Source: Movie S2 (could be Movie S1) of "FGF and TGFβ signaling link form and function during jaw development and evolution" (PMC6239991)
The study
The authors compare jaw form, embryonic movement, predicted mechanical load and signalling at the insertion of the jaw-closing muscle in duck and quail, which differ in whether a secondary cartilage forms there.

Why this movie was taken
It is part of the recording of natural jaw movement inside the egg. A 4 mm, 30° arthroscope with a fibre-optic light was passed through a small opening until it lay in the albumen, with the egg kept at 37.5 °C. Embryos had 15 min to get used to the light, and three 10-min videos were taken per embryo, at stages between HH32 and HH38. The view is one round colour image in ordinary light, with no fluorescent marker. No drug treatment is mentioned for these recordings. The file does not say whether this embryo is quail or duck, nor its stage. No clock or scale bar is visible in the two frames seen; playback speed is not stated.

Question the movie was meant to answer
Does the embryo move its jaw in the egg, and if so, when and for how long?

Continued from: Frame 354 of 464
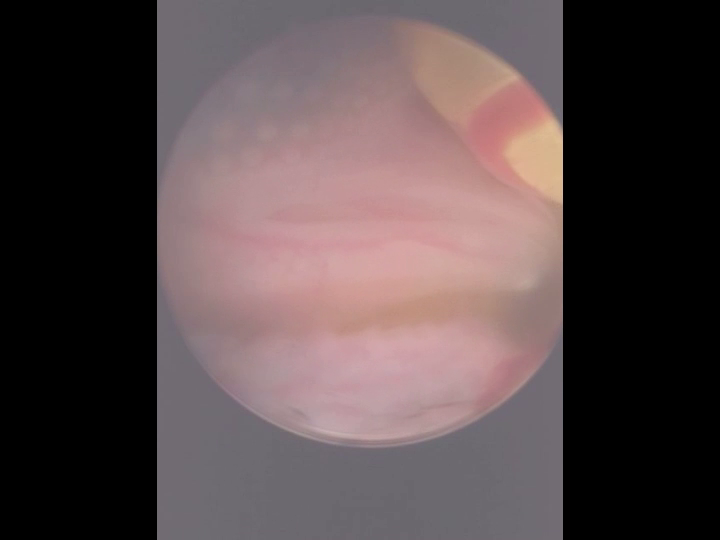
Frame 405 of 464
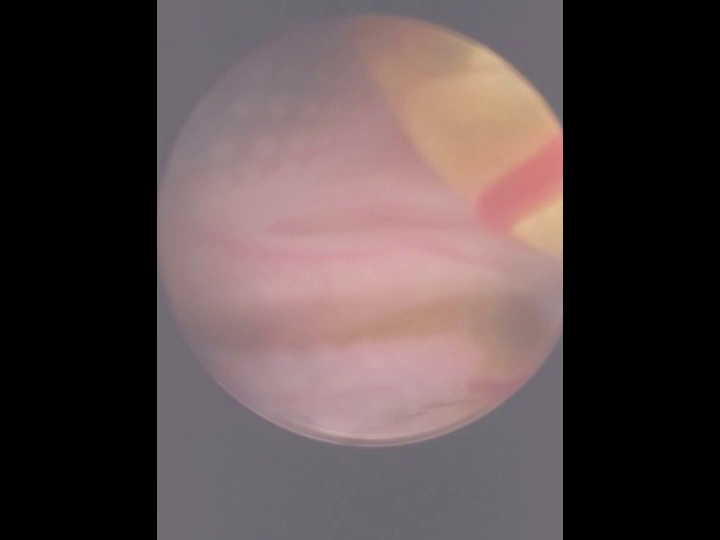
The embryo leaves its rest phase with movements of the whole head. Until about frame 384 it stays nearly quiet: the limb end eases back, uncovering yolk and a vessel, while the wide vessel creeps toward the beak. Between about 386 and 391 the head makes a small stroke away from the limb, reversing by 397; the field border shifts too, so part of it is scope movement. The head then keeps turning back toward the limb through 405. Quiet followed by out-and-back movement suggests a neck or trunk contraction in a new spontaneous bout; amnion contraction or yolk recoil could contribute.

From 391 the feather germs, mouth slit and jaws shift together toward the limb, while the wide vessel travels much farther and fresh yolk appears beside the head. The head is therefore probably rolling or turning as the yolk slides past. The jaw tip, visible through 403, is obscured at 405, when a pale, combed edge arrives beside it.

The mouth slit and the jaw vessel keep nearly the same spacing, so the jaw is carried with the head rather than opened. Nothing here shows adductor contraction loading its insertion, although blur and tilt could hide a small gape.

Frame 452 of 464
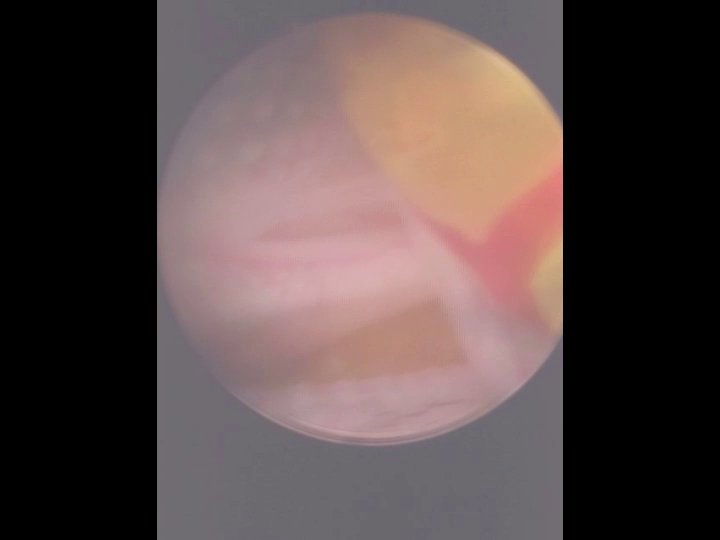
The embryo continues its bout, and a pale, oblique band sweeps across the tip of its beak. The band is in view by about 407, crosses the jaw's end by 417 to 421, draws back through 429 to 444, and returns with a combed edge at 452. It hides the beak tip, so it lies nearer the scope. It could be part of another limb, or a fold of amnion or yolk-sac membrane; its return favours renewed contraction, but fluid movement could drive it.

The feather germs and jaws shift toward the limb, jerk back at about 434 to 444, then shift again, suggesting head rolls, while the wide vessel moves further and uncovers a branch. The limb eases away from the probable lower jaw, exposing more probable yolk.

The mouth slit changes width: near the corner it narrows to about half by 416 to 422, recovers by 434 to 446, and starts to narrow again at 452. The jaw vessel beside it keeps nearly the same distance from the jaw margin. A small closing and reopening of the jaw is possible, but a rolling head would also change how much of the slit is seen, and the covered beak tip prevents a check. Adductor loading is not shown here.

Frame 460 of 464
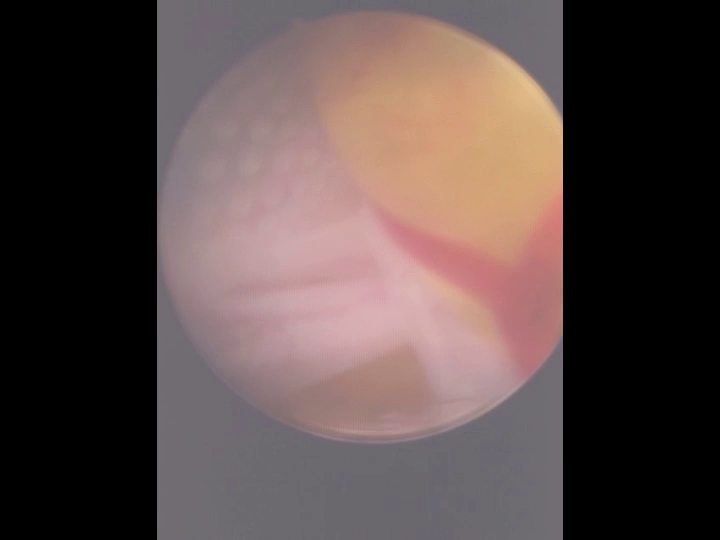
The embryo moves its head and limb together across the yolk, steadily from frame 452 and with blur still on the jaw's edge at 460. The feather germs, mouth slit, jaws and limb are all carried the same way, the limb almost out of view. The wide vessel shares part of this shift, so the scope or egg contents may have moved, but it also slides away from the beak, and from about 456 a strip of yolk opens beside it. That separation suggests the head is rolling or being pulled by neck or trunk muscles, late in the bout that began near frame 386; recoil of the yolk is possible.

The pale band now travels with the jaw instead of sweeping across it. This favours a fold of amnion or other membrane lying over the beak, although a limb carried with the head is not excluded.

The mouth slit narrows a little at most and does not widen, so the gape suggested earlier gains no support. The closure at 259–263 remains the clearest candidate for adductor loading.

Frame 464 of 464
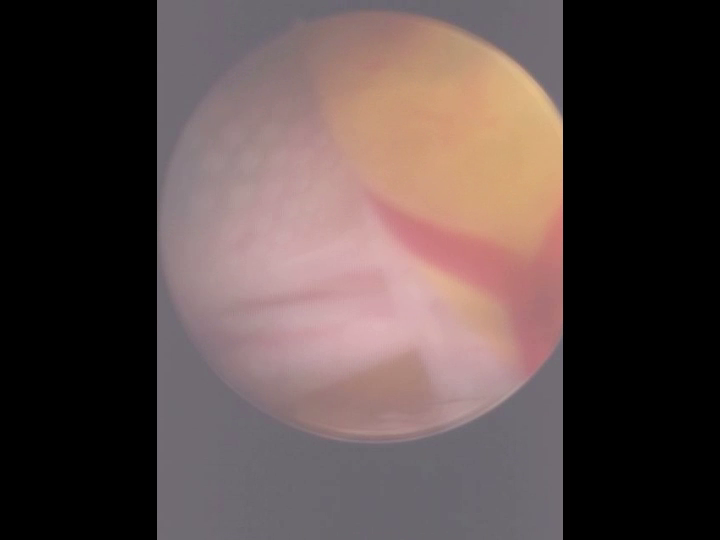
The embryo is still moving when the recording ends, and its head is probably rolling as it shifts. Through frame 462 the feather germs, mouth slit and probable lower jaw keep moving toward the limb's side. The jaw's free edge then stops and eases slightly back, while the mouth slit creeps closer to it. Surface features moving across a nearly steady outline fit rotation, probably by neck muscles late in the bout that began near frame 386, although yolk recoil is possible. From 463 the jaw and the pale band also shift together toward the wide vessel, supporting a membrane over the beak, and more of that vessel is uncovered.

The mouth slit is slightly narrower than at 460, so no gape accompanies this movement; rolling could produce the change as easily as a small closing. Overall, the embryo moves in bouts separated by quieter periods, with its head, its limb and its jaw. The opening that began near 67 and the closure at 259–263 are the two clear jaw movements, and adductor loading at the closure is inferred, not seen.

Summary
The embryo moves in bouts separated by quieter periods, as expected if immature motor circuits drive its muscles spontaneously. A probable limb, perhaps a wing, strokes in by frame 28 and again by 52, and withdraws by 58. It strokes at 97–110 and withdraws by 120, cycles at 190–259, and sweeps across the face at 270–324. Quieter periods fall around 121–190 and 324–384, and a last series of head movements runs from about 386 to the end.

The wedge beside the feather-germ skin is very probably the mouth. It has a closed corner, tissue inside that may be tongue, and a vessel along one jaw, like the mouth in the study's companion recording. The jaws lie together at first, part in a quick step at 67–73, widen slowly to about 100, narrow near 210, widen again by 225, and shut by 263. After that only a narrow slit shows. It halves in width by 416–422 and recovers by 434–446, which may be small jaw movement or head rolling.

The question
The movie answers this partly. The embryo very probably moves its jaw: it opens from about frame 67, stays open for roughly 190 frames, narrows by about a quarter near 210, and closes at 249–263, fastest at 259–263. Frames 100 and 179 show the gape; 263–265 show two blunt tips meeting; 60 and 319 show the closed mouth. The limb, the pale band or blur hides the beak at times, so small movements may be missed. Without a known playback speed, durations cannot be given in seconds. Adductor contraction is the likeliest cause of the quick closure, but muscle force and insertion load are not visible. Which jaw is upper is not settled, since the bright tip on the moving jaw could be an egg tooth. One unidentified embryo cannot compare duck with quail.

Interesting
1. The jaw opens in a quick step, widens slowly, holds a long gape, then shuts quickly. This could mean a depressor burst, weak sustained activity and an adductor burst, or simply a relaxed open posture between them. Confidence is good for the motion, low for the muscles. Electromyography of both muscles, with selective denervation, would test it.

2. Jaw narrowing accompanies limb strokes near 208 and 249–259, but not the similar stroke at 97–110, so limb pressure alone does not explain it. Brainstem and spinal circuits might fire together: in chick, spontaneous activity spreads widely through hindbrain and spinal cord (PMC4981603). Confidence is low, from one recording. Synchronised jaw and limb tracking across many bouts, then selective limb paralysis, could separate these.

3. The yolk and wide vessel slide past a quieter head at 121–160, more than five times as far as the feather-germ skin, and again at 324–354. Amnion contraction could move the embryo passively, but settling, head rolling or scope drift are alternatives. Confidence is moderate for relative motion, low for cause. Paralysing skeletal muscle while recording the amnion's contractions would test whether the sliding persists.

